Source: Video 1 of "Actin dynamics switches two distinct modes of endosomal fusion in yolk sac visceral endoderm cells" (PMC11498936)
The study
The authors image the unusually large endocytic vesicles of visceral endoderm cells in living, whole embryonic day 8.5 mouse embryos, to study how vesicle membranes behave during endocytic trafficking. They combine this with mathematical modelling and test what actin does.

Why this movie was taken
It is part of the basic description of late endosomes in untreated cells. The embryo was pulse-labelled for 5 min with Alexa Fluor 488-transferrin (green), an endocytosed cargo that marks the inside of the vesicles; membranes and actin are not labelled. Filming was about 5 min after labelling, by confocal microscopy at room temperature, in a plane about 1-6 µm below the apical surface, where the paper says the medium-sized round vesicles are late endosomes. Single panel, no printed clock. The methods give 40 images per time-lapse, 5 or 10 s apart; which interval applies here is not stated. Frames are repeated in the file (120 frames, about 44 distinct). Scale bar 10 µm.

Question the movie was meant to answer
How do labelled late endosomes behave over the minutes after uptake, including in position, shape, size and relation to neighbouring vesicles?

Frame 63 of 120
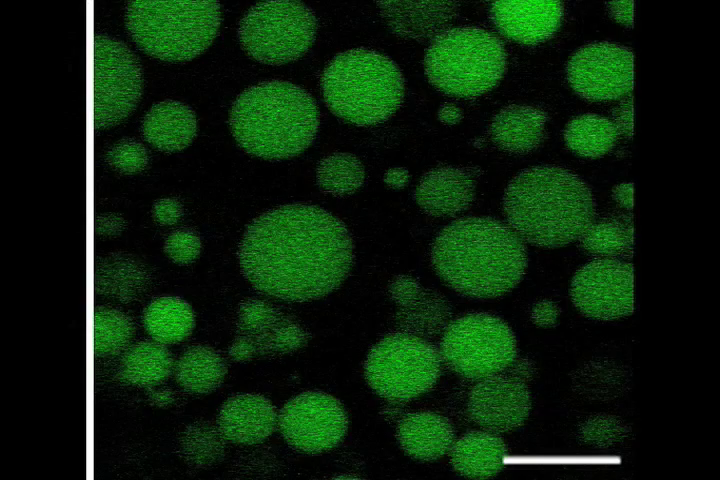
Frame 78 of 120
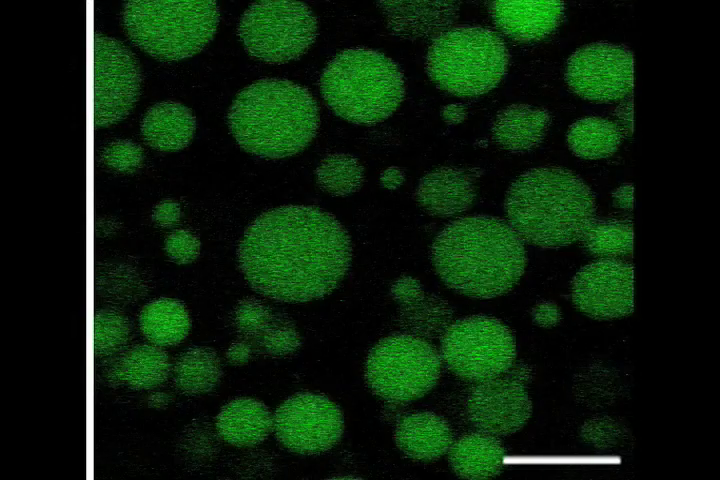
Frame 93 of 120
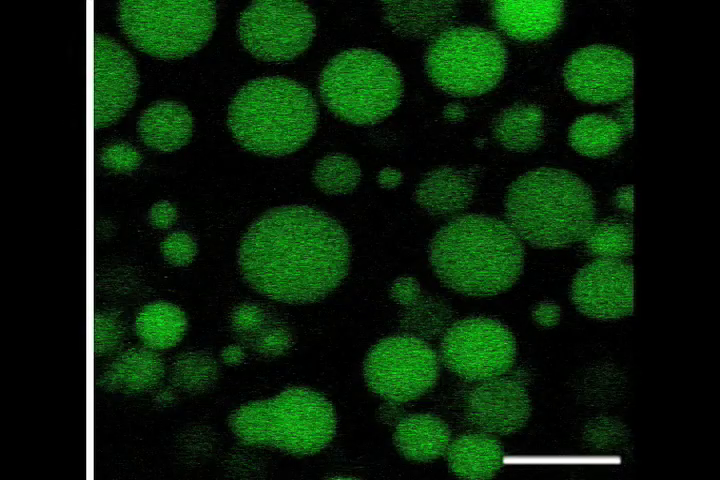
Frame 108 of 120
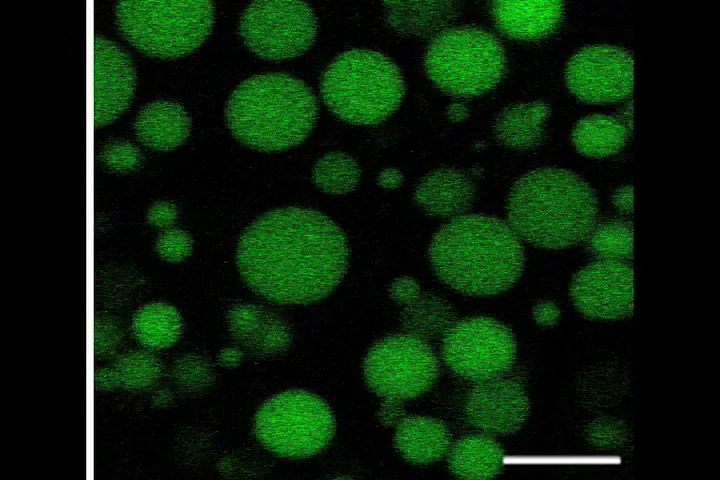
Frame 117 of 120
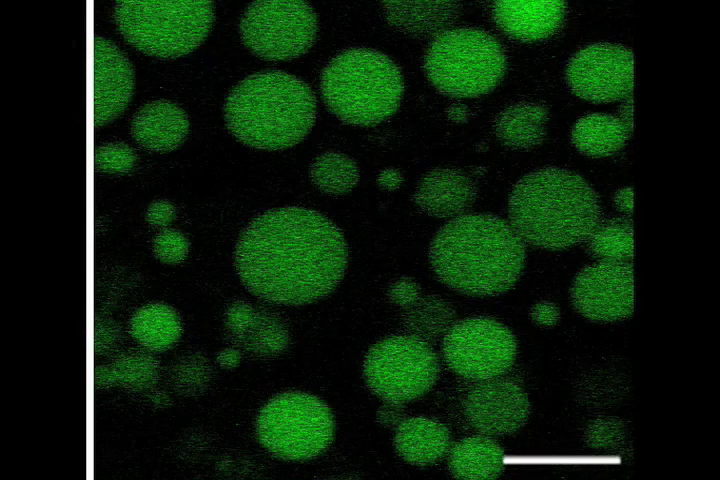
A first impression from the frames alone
Rounding of one fusion product stalls and then restarts, instead of slowing smoothly. Seen: after the dumbbell at frame 87, the body shortens clearly by frame 90, barely changes to frame 93, shortens again through frames 97 and 100, then levels off. By eye its length is about 197, 173, 170, 159, 142 and 140 close-up pixels at frames 87, 90, 93, 97, 100 and 103. Established: passive relaxation driven by tension and curvature against constant viscous drag should normally slow steadily as the shape evens out. Inference: a pause followed by renewed shortening suggests that something gave way. Candidates are stepwise removal of surplus membrane, release of a cytoskeletal or tether constraint, or a pulse of actin squeezing. The notes record slow rounding but not the restart.

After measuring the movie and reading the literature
One vesicle fusion slows, then speeds up again
In one of the four vesicle fusions that could be measured, the merged vesicle rounded up quickly, crawled for about 20-30 seconds with a side lobe still visible, then pulled the lobe in at about twice that speed; the other three were too fast to show such a pause, and the cause cannot be read from the movie.

What cannot be shown comes first: the cause cannot be tested, because the movie has one optical section, no membrane or actin label, and 10 s sampling; and the behaviour was seen in 1 of 4 measured fusions, with no clean repeat in 4 other movies. The other three fusions round in 2-4 images, too fast to reveal a pause.

Two late endosomes at the bottom of Video 1 merge at about 290 s. The first reader saw the product shorten, stall and restart. On the 40 distinct images, 10 s apart by the paper's own panel of this field, the product does not stop. It shortens by 1.15 um, then 0.36 and 0.41, then 0.82, then 0.32 um per image. Aspect ratio and every threshold agree. The speed-up falls between frames 97 and 100, when the neck is lost. So slowing and re-acceleration are supported; 'stall' is too strong.

Steady slowing is rejected at the error seen in large bystanders, and at 0.018 in aspect ratio (p=0.005), but not at 0.025 (p=0.13) or at 0.1 um in length. A fast control fusion passes the same test. Neighbours did not change comparably, and a simple passive proxy slows steadily, though it is not a membrane model.

Against a purely mechanical reading, the volume implied by the outline is 8-11% too high during the slow phase, so the shape is not a simple body of revolution then, and a tilting or flattened lobe remains about 30% likely. I favour a transient hold of the neck or lobe (about 45%), without knowing what holds it. A late actin squeeze fits poorly: in the paper actin peaks about 5 s after fusion and Arp3 is seen at 5-15 s, not at 30-40 s.

The event is slow, about 70-80 s from dumbbell to round, at or beyond the roughly 70 s maximum plotted for controls. That slowness is a known class: the paper counts rare slow explosive fusions in controls and shows long-lived pears after cytochalasin D. Its model describes a smooth neck opening or a persistently narrow neck, with no pause. The event itself is pictured in Figure 2A at 50 s spacing. What remains new is the uneven shortening of a single product, a modest kinetic detail. Fast volumetric imaging with membrane and actin labels over many fusions would decide it.

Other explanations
1. Three-dimensional geometry (about 30%): the lobe tilts, or the pear is not round in cross-section. FOR: body-of-revolution volume is 127 um3 before, 141, 137, 137 at images 30-32, then 128 and 124; the lobe looks pointed, then blunt. AGAINST: lobe/body intensity stays about 0.85-0.88 across images 30-32. A single section cannot exclude it.
2. Smooth decay plus measurement error (about 17%): needs aspect-ratio error near 0.025 or length error near 0.1 um. Three large bystanders show less, but a small one reached 0.020 and elongated shapes may be measured less well.
3. Duplicate frames, uneven timing or field-wide focus jump (under 3%): checks.
4. Late actin squeeze (about 5%, untested): paper shows actin and Arp3 at the distal side during rounding, but the averaged actin signal peaks about 5 s after fusion and the Arp3 example is at 5-15 s, not 30-40 s; this weighs against it.
5. Stepwise membrane removal (sub-case, untested): revolved surface falls 1.6, 3.6, 3.1, 8.8, 1.3 um2 per interval, but is derived from the same outline.

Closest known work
PMC11498936 (source; opened, figures as listed) is the nearest: same event pictured, rare slow explosive fusion in controls, long-lived pears under cytochalasin D, actin linked to speed. What is left as new is only the non-monotonic shortening of one control event. PMC10501449 (passages opened): Drosophila large secretory vesicles whose pores expand, stabilise and constrict under Arp2/3 and myosin II; similar idea of an actin-held pore, but exocytosis, not endosome rounding. PMC4359923 (abstract only): actomyosin contraction on fused lamellar bodies. PMC8514506 (abstract only): condensate fusion and shear relaxation, no membrane. Roberts 1999 known only as cited in the source.

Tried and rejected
Duplicate-frame explanation. Field-wide drift or focus jump. Threshold dependence. Single exponential: poor at bystander noise, chi2 41.6/8 for length, but 14.2/8 at 0.12 um; convex fit acceptable at that doubled error, p about 0.35. Curvature-flow null: monotone. Control fusion E1: consistent with steady slowing, p=0.39. Fifth fusion: segmentation merged with the scale bar, not used. Automatic repeat search returned mostly overlapping vesicles; a wider one gave pictures but no printed list, so candidates were only viewed. Centre fusion at 110-160 s contaminated by a touching vesicle, not used. Literature searches found no match.

